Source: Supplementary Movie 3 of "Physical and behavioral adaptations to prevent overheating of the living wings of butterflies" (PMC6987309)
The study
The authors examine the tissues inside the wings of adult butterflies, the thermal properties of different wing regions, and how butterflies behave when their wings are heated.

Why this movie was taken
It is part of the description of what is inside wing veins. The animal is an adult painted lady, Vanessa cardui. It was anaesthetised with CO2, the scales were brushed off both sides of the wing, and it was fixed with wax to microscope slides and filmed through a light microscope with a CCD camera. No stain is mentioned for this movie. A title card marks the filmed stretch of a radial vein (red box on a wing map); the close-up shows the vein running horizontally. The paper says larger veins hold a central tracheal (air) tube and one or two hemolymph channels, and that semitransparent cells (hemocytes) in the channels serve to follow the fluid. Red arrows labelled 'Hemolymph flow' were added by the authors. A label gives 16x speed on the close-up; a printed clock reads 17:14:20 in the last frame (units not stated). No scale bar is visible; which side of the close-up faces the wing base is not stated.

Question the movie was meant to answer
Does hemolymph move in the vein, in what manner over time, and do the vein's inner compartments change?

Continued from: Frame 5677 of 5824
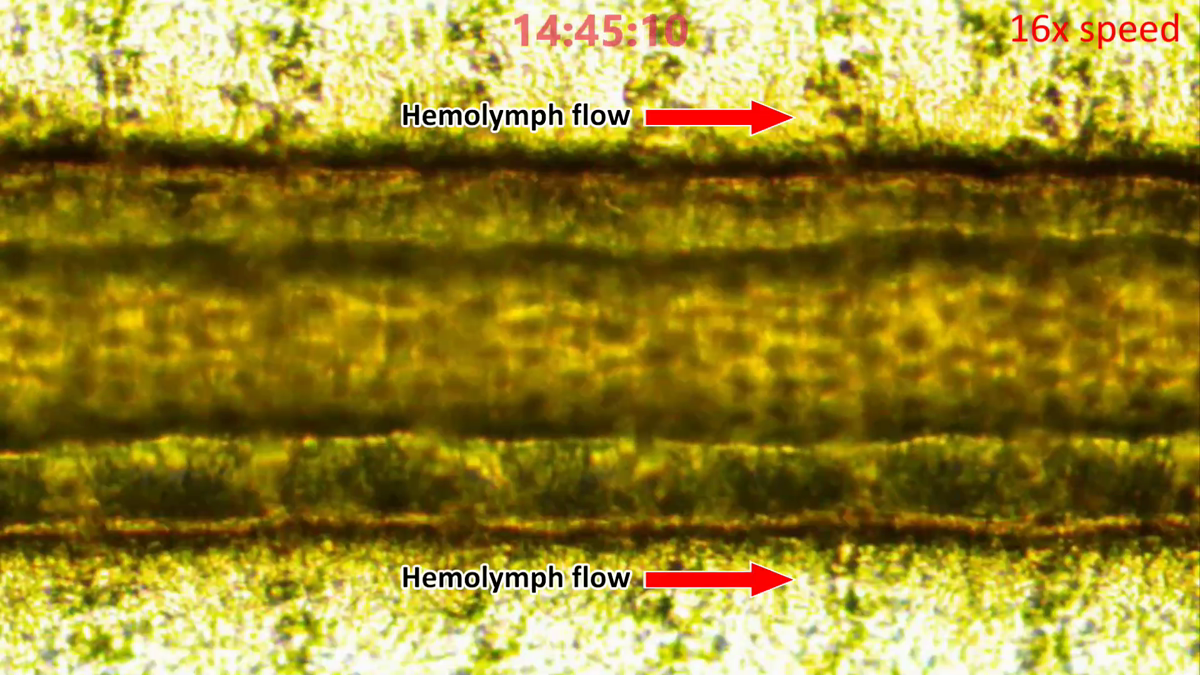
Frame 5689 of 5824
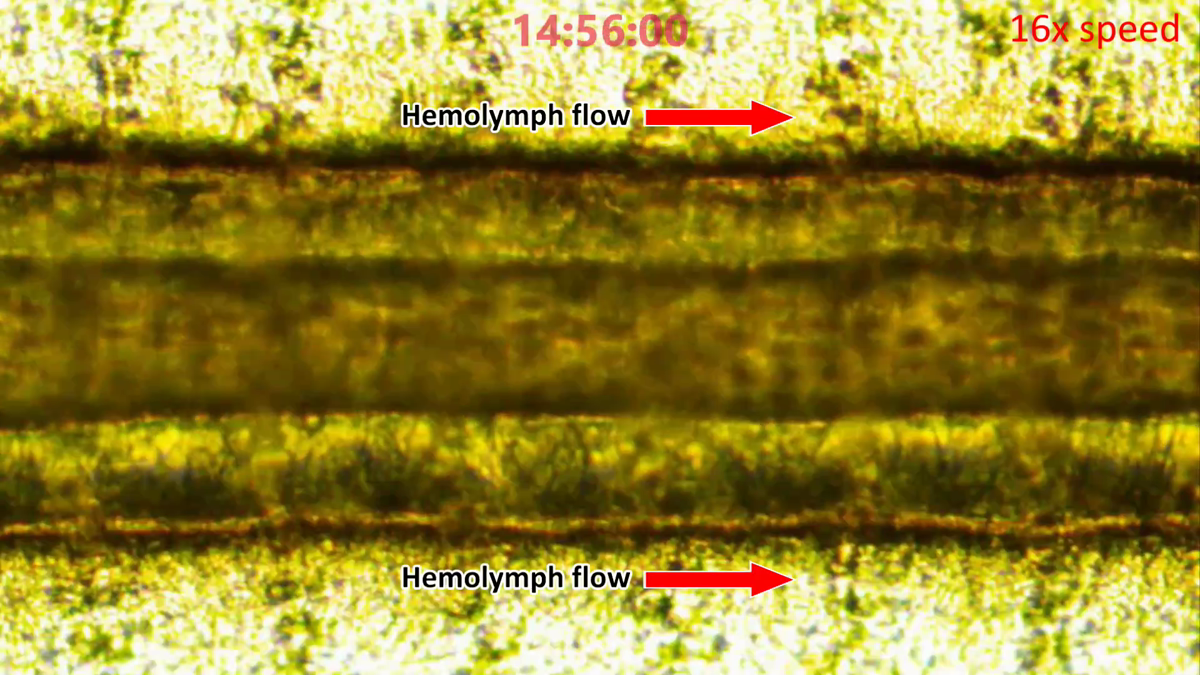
The wing is actively refilling: the trachea gives up volume and hemolymph takes its place, under an outward arrow throughout. The trachea narrows from just over half of the vein to about 45% and dims, while both channels widen and the cuticular walls stay put. This is the largest single step of the collapse, and it comes after flow has already turned outward.

This step takes about 11 seconds by the clock. The largest step of the last expansion, over a similar time, moved the tracheal borders well over half as far again. Collapse is therefore slower than inflation here, as it was in the 4x section, perhaps because rising hemolymph pressure squeezes air out gradually, while inflation follows a sudden pressure drop.

The filmed stretch narrows together along its length, so any spread of the collapse from base to margin is too quick or too gradual to show over this distance. The part nearer the base is simply the darker one.

As the trachea withdraws, fine dark strands become clear beside the fixed patches in the wider channel. They are probably attached tissue or fine tracheal branches, not hemocytes.

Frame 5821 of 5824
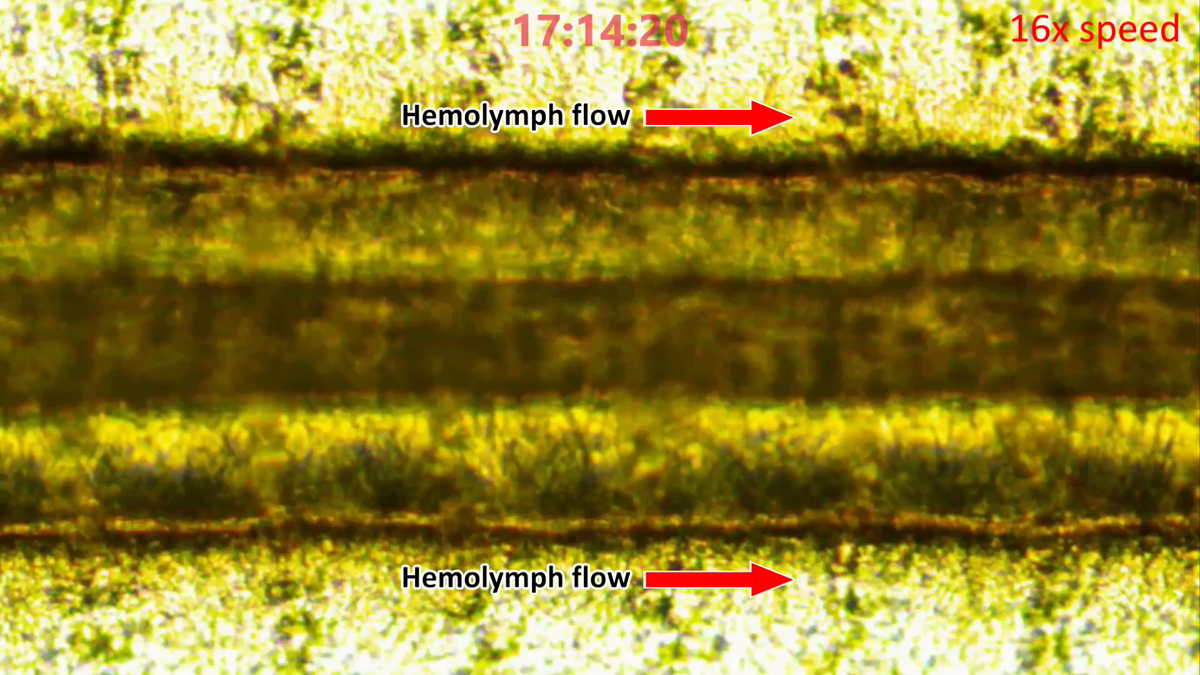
The wing finishes refilling and settles into its filled rest, with the trachea back in its contracted state. Most of the remaining narrowing comes in the first 20 seconds or so. The trachea then creeps to about a third of the vein by roughly 16:00, dim again, and holds there for the last 75 seconds. Both channels widen between unmoving cuticular walls, so hemolymph has taken up the space that air lost.

The arrow stays outward throughout, so any residual inflow in the last minute is matched by little or no visible local narrowing. It probably supplies more distal stretches while pressures even out, though speed cannot be read.

The trachea still looks darker toward the base at rest, which fits fixed differences in wall or lighting.

Overall, the vein shows tidal exchange with a period a little under four minutes. On that rhythm, another emptying would be due soon after the movie ends. Its driver, perhaps heart reversal, remains unseen.

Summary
The radial vein is a stiff cuticular tube in which an air-filled trachea and two hemolymph channels trade space. In the filled rest state, the trachea is dim and about a third of the vein's width. Flow then drifts into a weak seep toward the base (frame 3097) while the trachea creeps wider. Around a sharp basal dip and brief inward surges, the trachea swells to over half, brightens and squeezes both channels. Hemolymph drains in uneven pushes, peaking at −1.1 to −1.6 mm/s on the authors' trace. Flow then turns outward, reaching about 1 mm/s, before fading in a long tail while the trachea contracts. The two real-speed clips show one emptying and its refilling in reverse order, since their traces overlap.

In the 16x section, taking the clock as minutes and seconds, the trachea passes half-expansion near 1:28, 6:00, 9:50 and 13:38. From about 16:00 to 17:14 the vein rests filled. The first interval is about 4.5 minutes and the next two about 3 min 50 s, like the 4x section. Heart reversal, wing hearts or air sacs may drive this, as in the Atlas moth [PMC10036482], but no driver is visible.

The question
The movie answers it clearly for compartment changes and partly for flow. Tracheal expansion and contraction between unmoving walls are directly visible: frame 4933 shows partial expansion, frame 5197 nearly 60% of the width and frame 5821 the contracted state. Hemolymph moves tidally, alternating between outward and basal flow, with surges and long slow tails (frames 1477, 2341, 3073 and 3829). Moving hemocytes are marked in both channels in both directions, mostly in the wider one, so both carry fluid. However, I could not follow individual cells, so direction and speed rest on the authors' arrows, filter and trace, and the 16x section has no trace. The movie shows one stretch of one vein under CO2 anaesthesia.

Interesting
1. The trachea here changes ahead of the fluid. In the 4x section its widest and narrowest points come a few seconds before the arrow flips, and its fastest change precedes the fastest flow by roughly 15–20 s. This proximal stretch may swell or collapse first, while flow through it sums later changes farther out. Fairly sure of the order, as far as the trace is aligned with the video; unsure of the cause. Test: record hemocyte speed and tracheal width at several sites from base to margin, together with heartbeat.

2. Inflation is faster than collapse. In the 4x section the middle half of the expansion takes about 10 s, whereas the middle half of the collapse takes 21–24 s and its tail lasts over a minute. A sudden thoracic pressure drop may inflate the trachea, with air leaving against resistance. Sure of the asymmetry, unsure of the cause. Test: film in real time while recording thoracic pressure and spiracle opening.

3. The trachea dims whenever it narrows. Its wall may fold or flatten, scattering more light, so width alone could misjudge volume. The recurrence is certain; the folding is a guess. Test: image cross-sections by optical coherence tomography or fast X-ray microtomography.

